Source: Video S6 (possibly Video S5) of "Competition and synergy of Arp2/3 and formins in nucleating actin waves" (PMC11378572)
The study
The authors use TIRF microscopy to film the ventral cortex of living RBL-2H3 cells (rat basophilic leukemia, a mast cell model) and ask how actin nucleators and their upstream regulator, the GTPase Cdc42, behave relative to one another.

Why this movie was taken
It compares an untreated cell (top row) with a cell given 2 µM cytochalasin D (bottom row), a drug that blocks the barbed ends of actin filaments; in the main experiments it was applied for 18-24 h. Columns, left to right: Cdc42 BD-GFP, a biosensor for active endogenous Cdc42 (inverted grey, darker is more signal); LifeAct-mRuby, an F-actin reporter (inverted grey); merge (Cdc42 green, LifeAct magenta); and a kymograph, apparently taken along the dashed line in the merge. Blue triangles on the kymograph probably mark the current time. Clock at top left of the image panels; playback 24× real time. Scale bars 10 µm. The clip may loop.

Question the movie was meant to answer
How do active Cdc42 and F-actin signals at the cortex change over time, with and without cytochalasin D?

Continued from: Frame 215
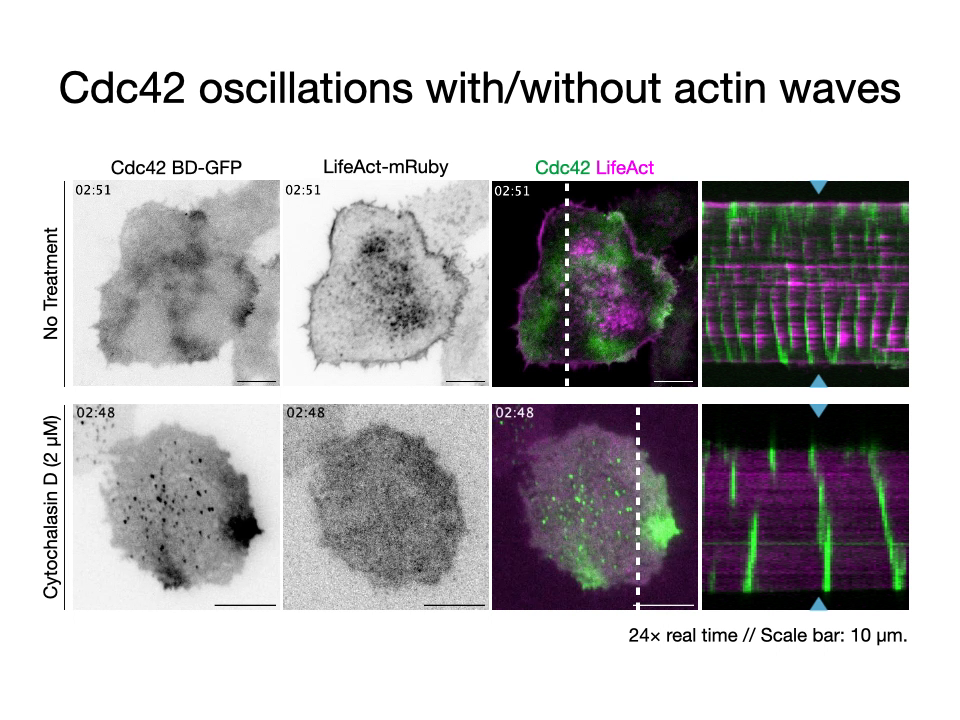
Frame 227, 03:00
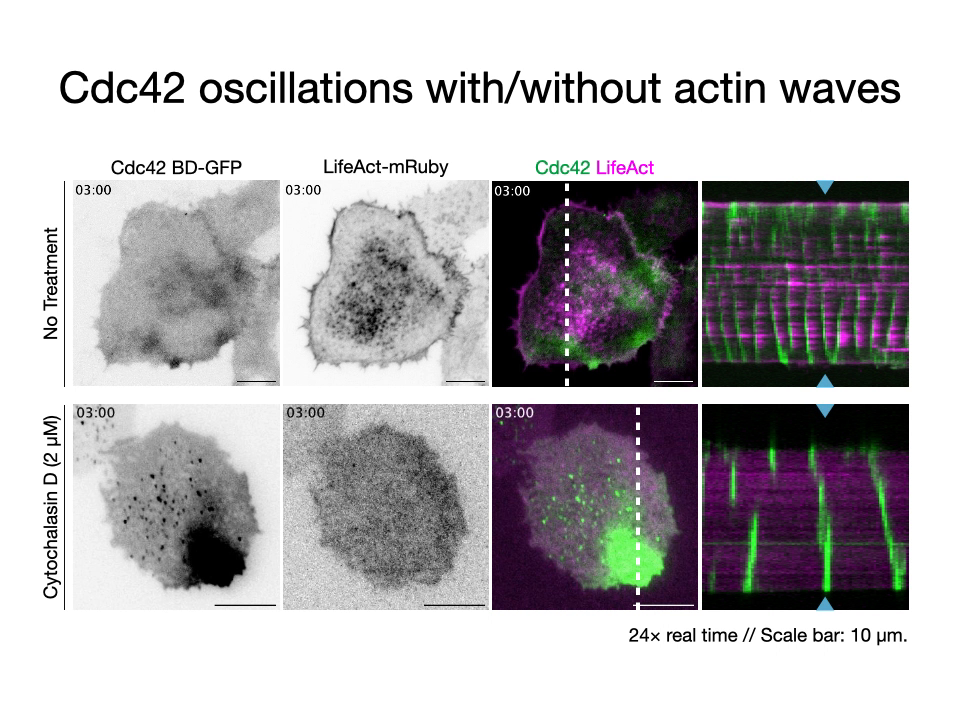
Active Cdc42 in the treated cell converges from two sides into one large patch, as two waves travelling in opposite senses would when they meet. By 02:52 the right-margin domain has split into two lobes; the upper one fades by 02:56, while the lower one continues down the margin. The bottom-edge patch meanwhile extends inward and moves toward it. By 03:00 a very strong domain about 10 µm across fills the lower right where they meet. Much of that area was quiet at 02:52, so rested membrane probably amplified the incoming activity through GEF feedback, perhaps using activators released as the right domain collapsed. LifeAct stays flat.

In the untreated cell, Cdc42 fires across the lower left at 02:54, then condenses by 02:57 into left- and right-interior foci. The left focus fades by 03:00 as actin puncta cluster densely there; they peak near 03:03, repeating the 5 s lag. Lower-right puncta thin out, probably because their nucleation input ended earlier.

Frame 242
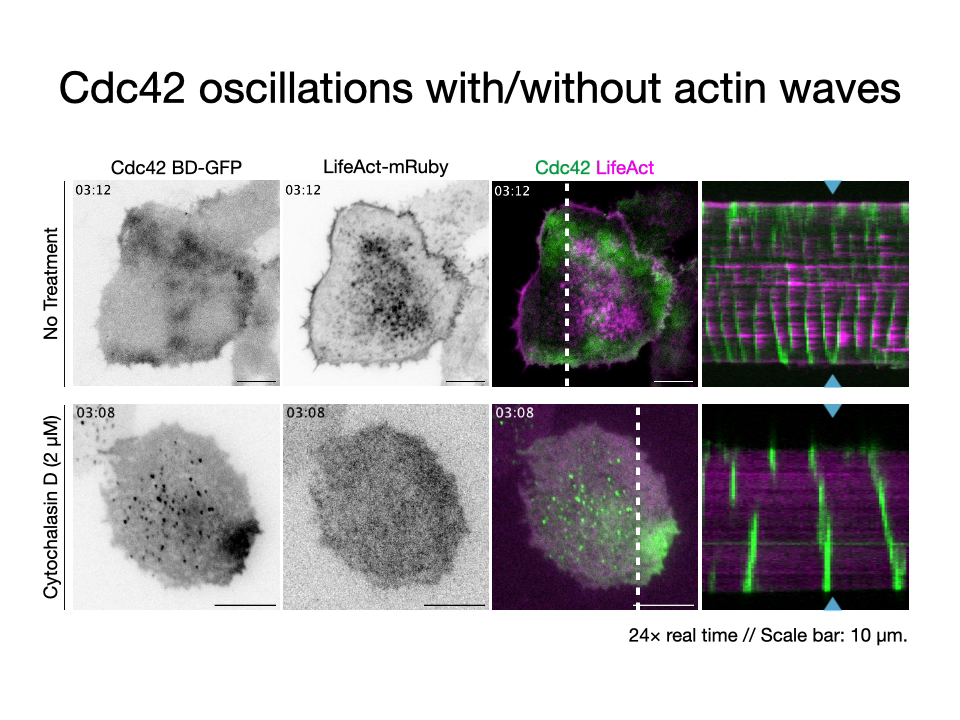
Active Cdc42 in the treated cell passes from a large interior domain to the right margin, probably because inhibition shuts down the older core while recovered membrane ahead can still ignite. The lower-right domain stretches upward and inward by 03:04. By 03:08 its interior is only a faint haze, while the margin beside it, largely quiet at 03:00, is strongly active. The merger of the two waves therefore did not extinguish activity: one front leaves it, moving up the right margin. That margin was last strongly active around 02:48-02:52, so it can refire within about 20 s. LifeAct stays flat, so GAP recruitment or GEF loss remains the likelier cause of shut-off.

In the untreated cell, a strong lower-right Cdc42 domain at 03:03 moves inward to the lower centre by 03:09, at about 1 µm/s, and puncta cluster densely behind it by 03:09-03:12. At the lobe's base, Cdc42 activity at 03:09 gives way to puncta by 03:12. Left-interior puncta, densest near 03:03, are much weaker by 03:12, so the extra actin there turns over in roughly 10 s once Cdc42 input stops.

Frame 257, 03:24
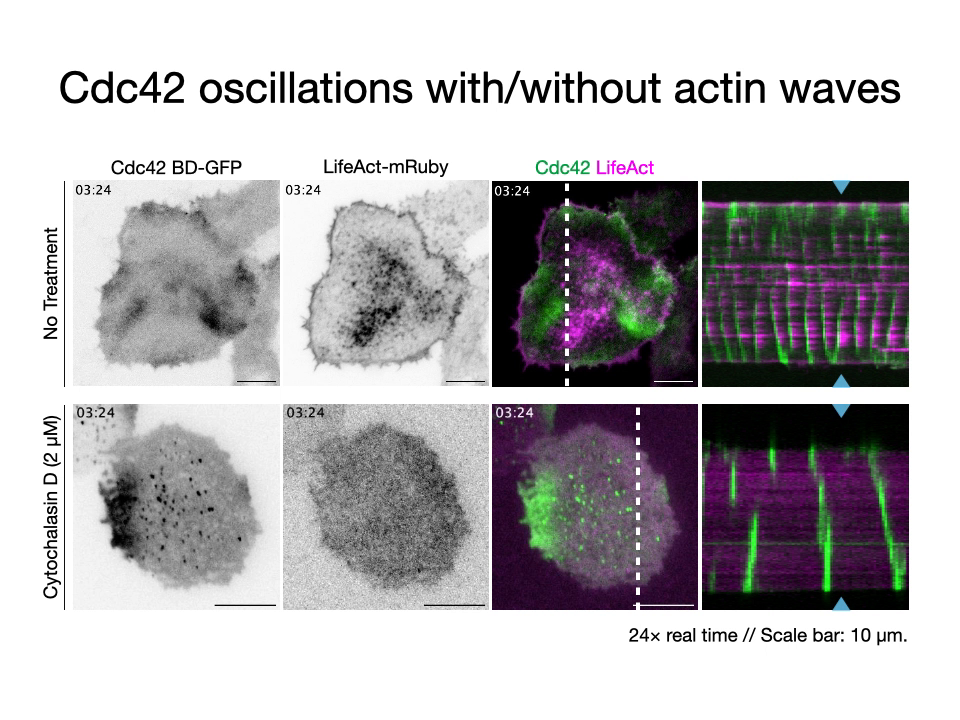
Active Cdc42 in the treated cell shifts its strong firing from the right margin to the opposite side, where rested membrane has crossed threshold. The right domain condenses at the tip by 03:12, weakens by 03:16 and then creeps on up the right margin as a faint edge focus through 03:24. A trace at the upper-left edge is already present at 03:12, while the right domain is still strong. It grows by 03:16 and moves down the left margin; with a lower-left focus at 03:20 it becomes a strong domain over 10 µm long by 03:24. The cell is about 25 µm wide, too far for the earlier slow wave to cross in 4 s, so the left side probably ignited locally. GEF released from the fading right domain could then help the left one grow, though coincidence is possible. LifeAct stays flat.

In the untreated cell, a lower-left interior Cdc42 focus peaks at 03:18 and disperses by 03:21 as actin puncta cluster there, peaking at 03:24, again about 5 s behind. By 03:24 Cdc42 forms a band on the left of that dense cluster, suggesting outward spread. The right-flank domain also moves inward, becoming a crescent with puncta appearing behind it.

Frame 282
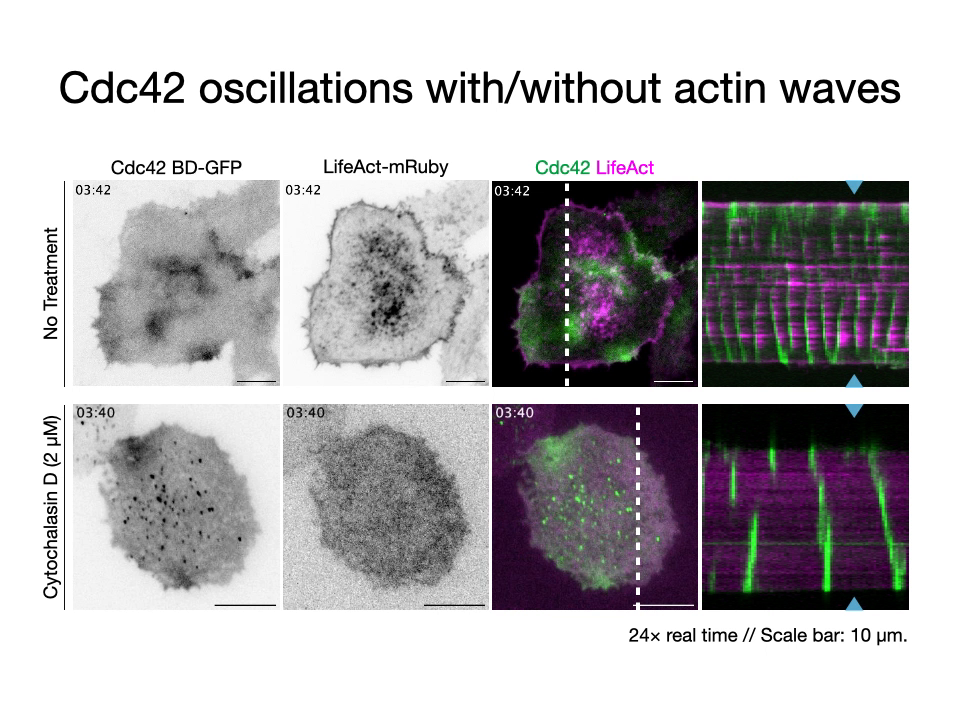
Active Cdc42 in the treated cell shuts off and refires within seconds, so recovery can be rapid without a detectable actin wave. The left-edge domain rounds up slightly inward by 03:28 and is a faint interior patch by 03:32. By 03:36 only weak edge foci remain, the clearest at the lower left, and by 03:40 the upper-left and bottom edges fire. The bottom-edge activity could be the weakened left-margin wave carrying on. The upper-left cortex was last active around 03:12-03:20, so it has recovered within 20-30 s. Inhibition is probably local and short-lived, such as transient GAP recruitment. LifeAct stays flat.

In the untreated cell, the left Cdc42 band reaches the margin by 03:27, supporting outward spread. Lobe activity ignites near the margin and travels to the lobe's base by 03:39 at roughly 1 µm/s, with puncta filling the lobe behind it from 03:36. The right-flank crescent sweeps inward and fades, leaving a dense lower-centre cluster. By 03:42, Cdc42 lies mostly between these actin-filled wakes and refires in the lower-left interior, 24 s after its last peak.

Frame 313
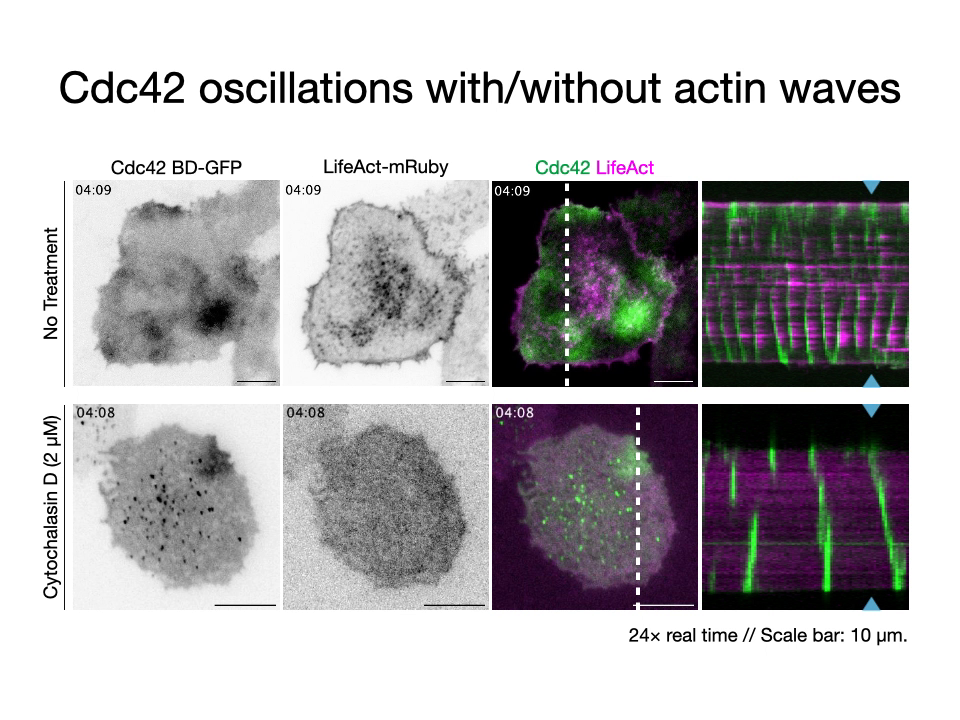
In the treated cell, active Cdc42 makes one strong pulse that travels along the upper edge and fades gradually, so its shut-off can be slow as well as abrupt. The upper-left focus expands along the upper edge by 03:48, with an inward tail. By 03:52-03:56 activity shifts rightward and inward, and by 04:00 only a faint haze remains. An upper-right edge focus at 04:04 grows by 04:08, in line with the path and the roughly 0.5 µm/s pace of the earlier activity. It is therefore more likely a weakened wave recovering through GEF feedback than an unrelated ignition. LifeAct stays flat, so a GAP-like brake that builds slowly is plausible.

In the untreated cell, left-interior Cdc42 at 03:48 disperses by 03:51 as actin puncta cluster there, peaking about 5 s after Cdc42; most have faded by 04:00, again under 10 s. The lower-centre domain moves outward to the right margin by 04:00, then activity returns inward by 04:09, with scattered puncta appearing on that flank. Cortex that has just been crossed therefore becomes excitable again within about 20 s, letting waves reverse direction. Lower-left activity at 04:06 likewise gives way to puncta by 04:09.

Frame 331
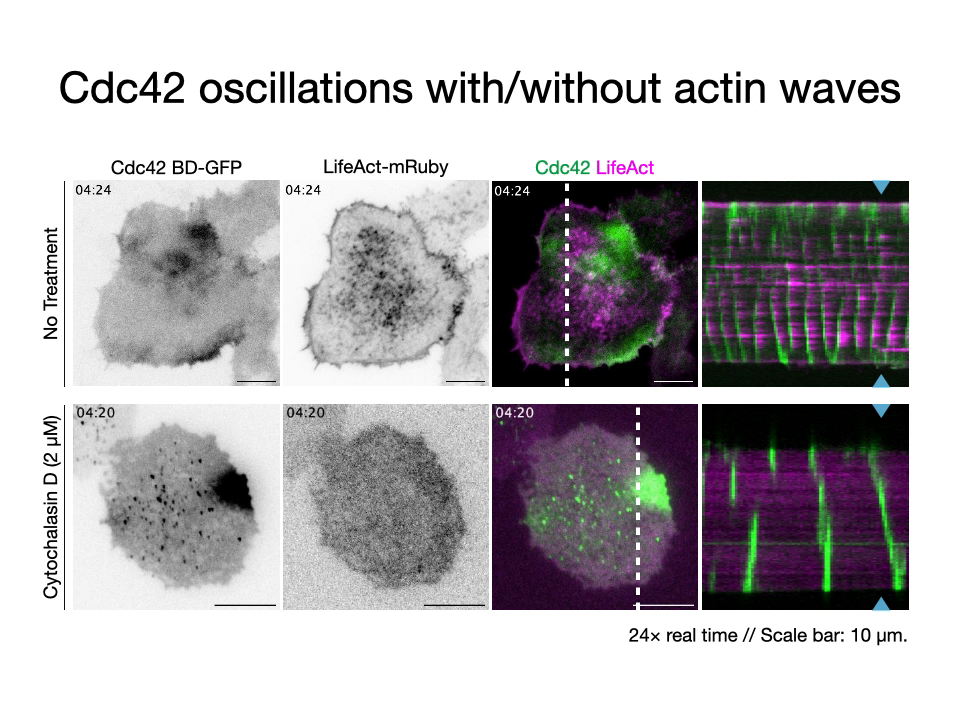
Active Cdc42 in the treated cell turns a weak edge focus into a strong travelling patch, probably as GEF-driven positive feedback outpaces inhibition. Between 04:08 and 04:20 the patch moves about 5 µm down the right margin (roughly 0.5 µm/s). It changes little in strength until 04:12, then surges by 04:16-04:20 while the membrane behind it quiets. It continues the run that began at the upper left, opposite in sense to the early lower-margin circulation, so direction is not fixed. A faint new focus appears on the left margin by 04:20. LifeAct stays flat under the strong patch, which argues against detectable actin assembly driving either advance or amplification.

In the untreated cell, the lower-right Cdc42 domain of 04:09 gives way to dense actin puncta by 04:12, within the usual lag, while activity disperses around them and then retreats to the edges. Cdc42 refires on the left of the lobe by 04:18, spans it by 04:21 and splits between its right side and base by 04:24, as puncta fill the lobe. That crossing is faster than 1 µm/s, so near-synchronous local ignition may contribute.

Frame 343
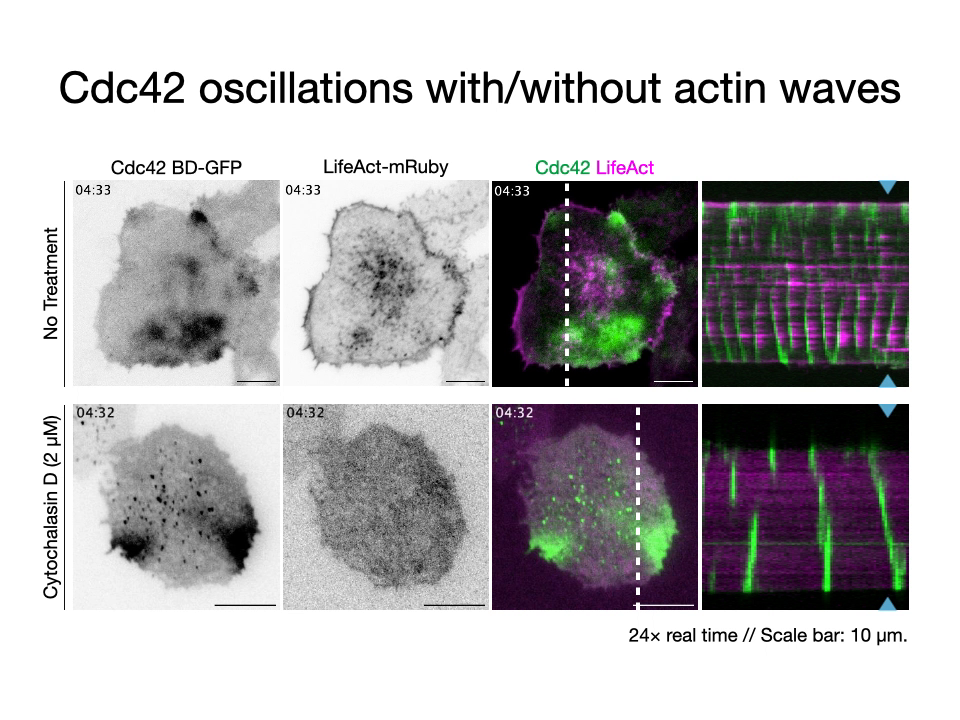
In the treated cell, active Cdc42 advances on one side while igniting separately on the other, so competition for shared activators is not strict enough to allow only one domain. By 04:24 the right patch grows into a wedge reaching inward and down the margin. By 04:28 its inward part is fading while the front continues to the lower right by 04:32, advancing at roughly 0.6 µm/s. The faint left-margin focus of 04:20 moves down to the lower left by 04:28 and becomes strong by 04:32, so it started while the right domain was still growing. GEF released by a dying domain is therefore not needed to start the opposite one, although the right domain's fading inward part could help the later growth. LifeAct stays flat.

In the untreated cell, lobe Cdc42 retreats to the tip by 04:30, and puncta thin in the lobe by 04:33. Lower-edge activity moves inward and spreads across the lower centre by 04:33. Puncta appear at the lower-left site active at 04:30, while the lower right is still largely puncta-free, as expected if Cdc42 fires first.

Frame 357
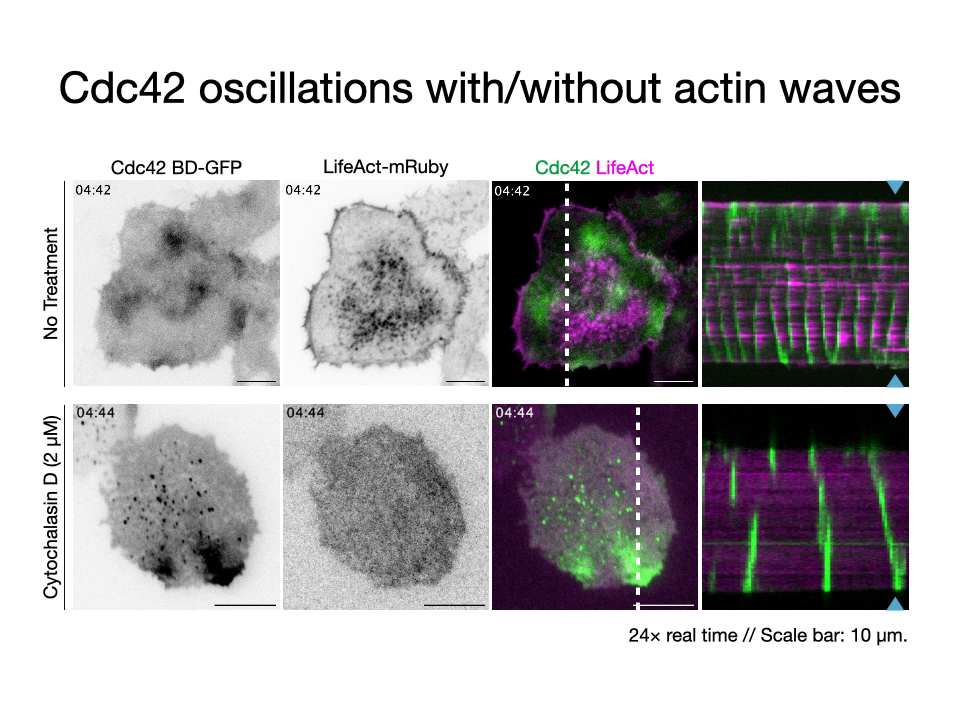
Active Cdc42 in the treated cell now travels as two waves at once in opposite senses, so direction is set locally rather than by a cell-wide rotation. Between 04:32 and 04:44 the right domain moves down its margin while the left one moves along the lower edge toward it, each at roughly 0.5 µm/s, leaving quiet membrane behind. Both weaken by 04:40, and the right one regains strength by 04:44, probably through GEF feedback in rested membrane. They converge on the bottom edge but remain separated by a quiet gap, so the frames do not yet show whether they merge or annihilate. LifeAct stays flat.

In the untreated cell, lower-centre Cdc42 moves inward, condensing into a band by 04:36 and a crescent by 04:39, at roughly 1 µm/s. The lower right, largely puncta-free at 04:33, is densely filled by 04:39, confirming that Cdc42 fired first. By 04:42 the crescent breaks up around this actin-rich wake, and the lobe refires about 20 s after its last pulse.

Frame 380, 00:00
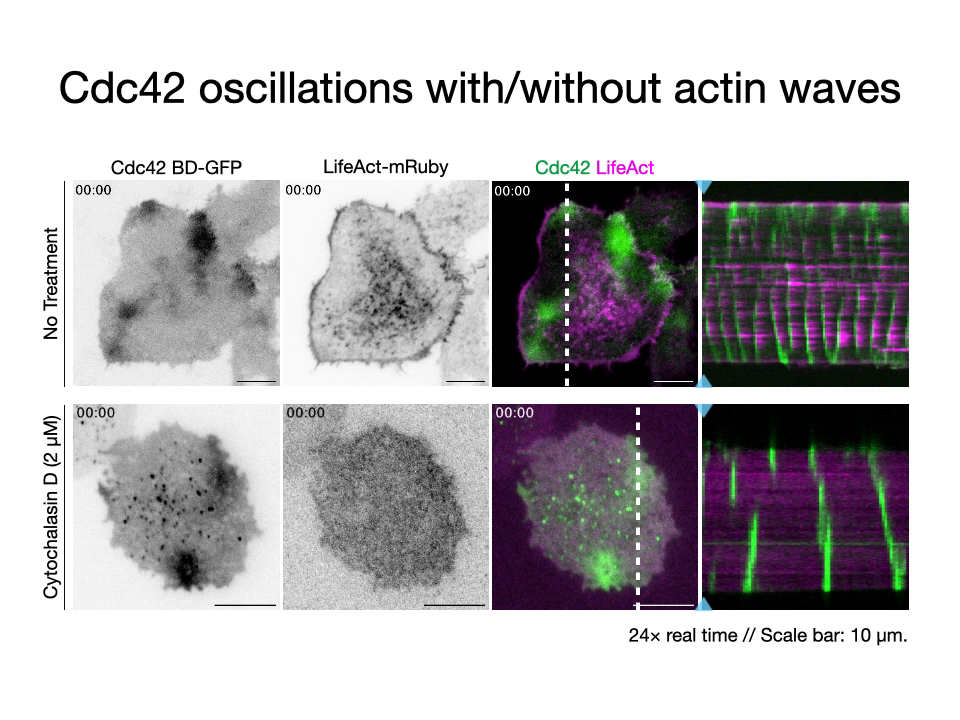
In the treated cell, the two active Cdc42 waves meet, merge and then extinguish together, as expected if neither can continue into the refractory membrane the other has left. Both domains join at the bottom edge by 04:48 and swell into one intense patch by 04:52. It shrinks toward the edge by 04:56 and is only a faint haze by 05:00, while LifeAct stays flat. The merger at 03:00 ended differently, with one front leaving it, so the outcome probably depends on how far the membrane ahead has recovered. Rapid shut-off after such strong activation probably reflects GAP recruitment or GEF loss, and needs no detectable actin wave.

In the untreated cell, lobe Cdc42 gives way to actin puncta by 04:48. Right-flank activity moves up the margin, condenses at the tip by 04:54, then spreads inward by 04:57; puncta fill its wake by 05:00, again a few seconds behind. The older lower-centre puncta thin out.

The return to 00:00 is the clip looping, not a biological reset. Over the whole film, a typical site fires about every 24 s untreated but only about every 80 s, and less regularly, under drug, so actin may tune timing, though this compares only one cell each.

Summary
Cdc42 behaves as an excitable switch at the ventral cortex: it activates locally, spreads into resting membrane and shuts off within seconds. GEF-driven feedback and GAP-like inhibition probably do this, though neither was imaged. In the untreated cell, active Cdc42 pulses and travels at roughly 1 µm/s, and a typical site, including the upper lobe, refires every 18-27 s (median 24 s). F-actin puncta brighten in its wake, peaking about 5 s after Cdc42, and dim once Cdc42 has left. Nucleators were not imaged here; in the same cell type F-actin trails N-WASP by about 5 s, and a formin inhibitor stopped the waves while an Arp2/3 inhibitor did not (PMC10985548), so formins probably supply much of this actin.

In the cytochalasin D cell, LifeAct stays nearly flat, yet Cdc42 keeps firing, largely as waves that follow the margin at 0.4-0.7 µm/s in either sense. One climbs the right margin (00:12-00:48); another runs from the left edge along the bottom to the right (00:32-01:16), nearly dies and resurges at the upper right (01:40). Over half the cortex fires at 01:48 and the cell rests at 02:08-02:16. Two waves meet at the lower right (03:00), and one front continues. A later wave runs from the upper left over the top and down the right (03:40-04:44), meets an opposing one at the bottom edge by 04:52, and both fade by 05:00. Cdc42 therefore cycles without detectable actin waves, while actin responds when filaments can grow.

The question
The movie answers this partly: qualitatively clear, mechanistically incomplete. Untreated, Cdc42 and actin both recur, with Cdc42 first at every site examined (lower right, 04:33-04:39; left interior, 03:18-03:24). The lag between peaks is about 5 s; with images every 3 s, it is known to within a second or two. Under drug, Cdc42 still pulses and travels while LifeAct shows no matching wave (01:08, 02:48, 04:44-04:52): an average Cdc42 pulse is followed by a slow LifeAct rise of only about 3% of the cell's signal, against about 20% in the untreated cell. Pulses at one site are rarer under drug, about every 80 s, and irregular; the kymographs agree. A companion movie of the same study shows Cdc42 patches travelling after 22 h of the drug in other cells without matching LifeAct waves. Organised actin waves are thus dispensable for Cdc42 cycling. Short filaments below detection could remain, and one cell per condition cannot establish how actin affects timing or speed.

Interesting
1. Many treated-cell pulses begin at the margin and then follow it (01:32, 02:20, 04:20). Edge curvature or adhesion might lower the threshold, for example through F-BAR proteins. I am fairly sure of the pattern, unsure of the cause. Map ignition sites and wave paths on micropatterned cells and deplete FBP17 or CIP4.

2. Opposing waves merge and extinguish at 04:48-05:00, but at 03:00 one front survives and re-lights the right margin some 20 s after it last fired. This suggests a refractory period of roughly that length, though activator depletion would look similar, and I have only these two clear collisions. Trigger paired waves at set delays with an optogenetic Cdc42 GEF while imaging candidate GAPs and GEFs.

3. Many actin puncta keep their exact positions for minutes while Cdc42 passes: the puncta pattern still matches itself after 3 min, and the match vanishes with a 1 µm shift. Each wave therefore seems to recharge existing sites, and the roughly 10 s turnover applies to the added actin. Podosome-like scaffolds are one possibility. I am confident of the fixed sites, unsure what they are. Track single puncta with an Arp2/3, formin or adhesion marker, and measure turnover by FRAP.

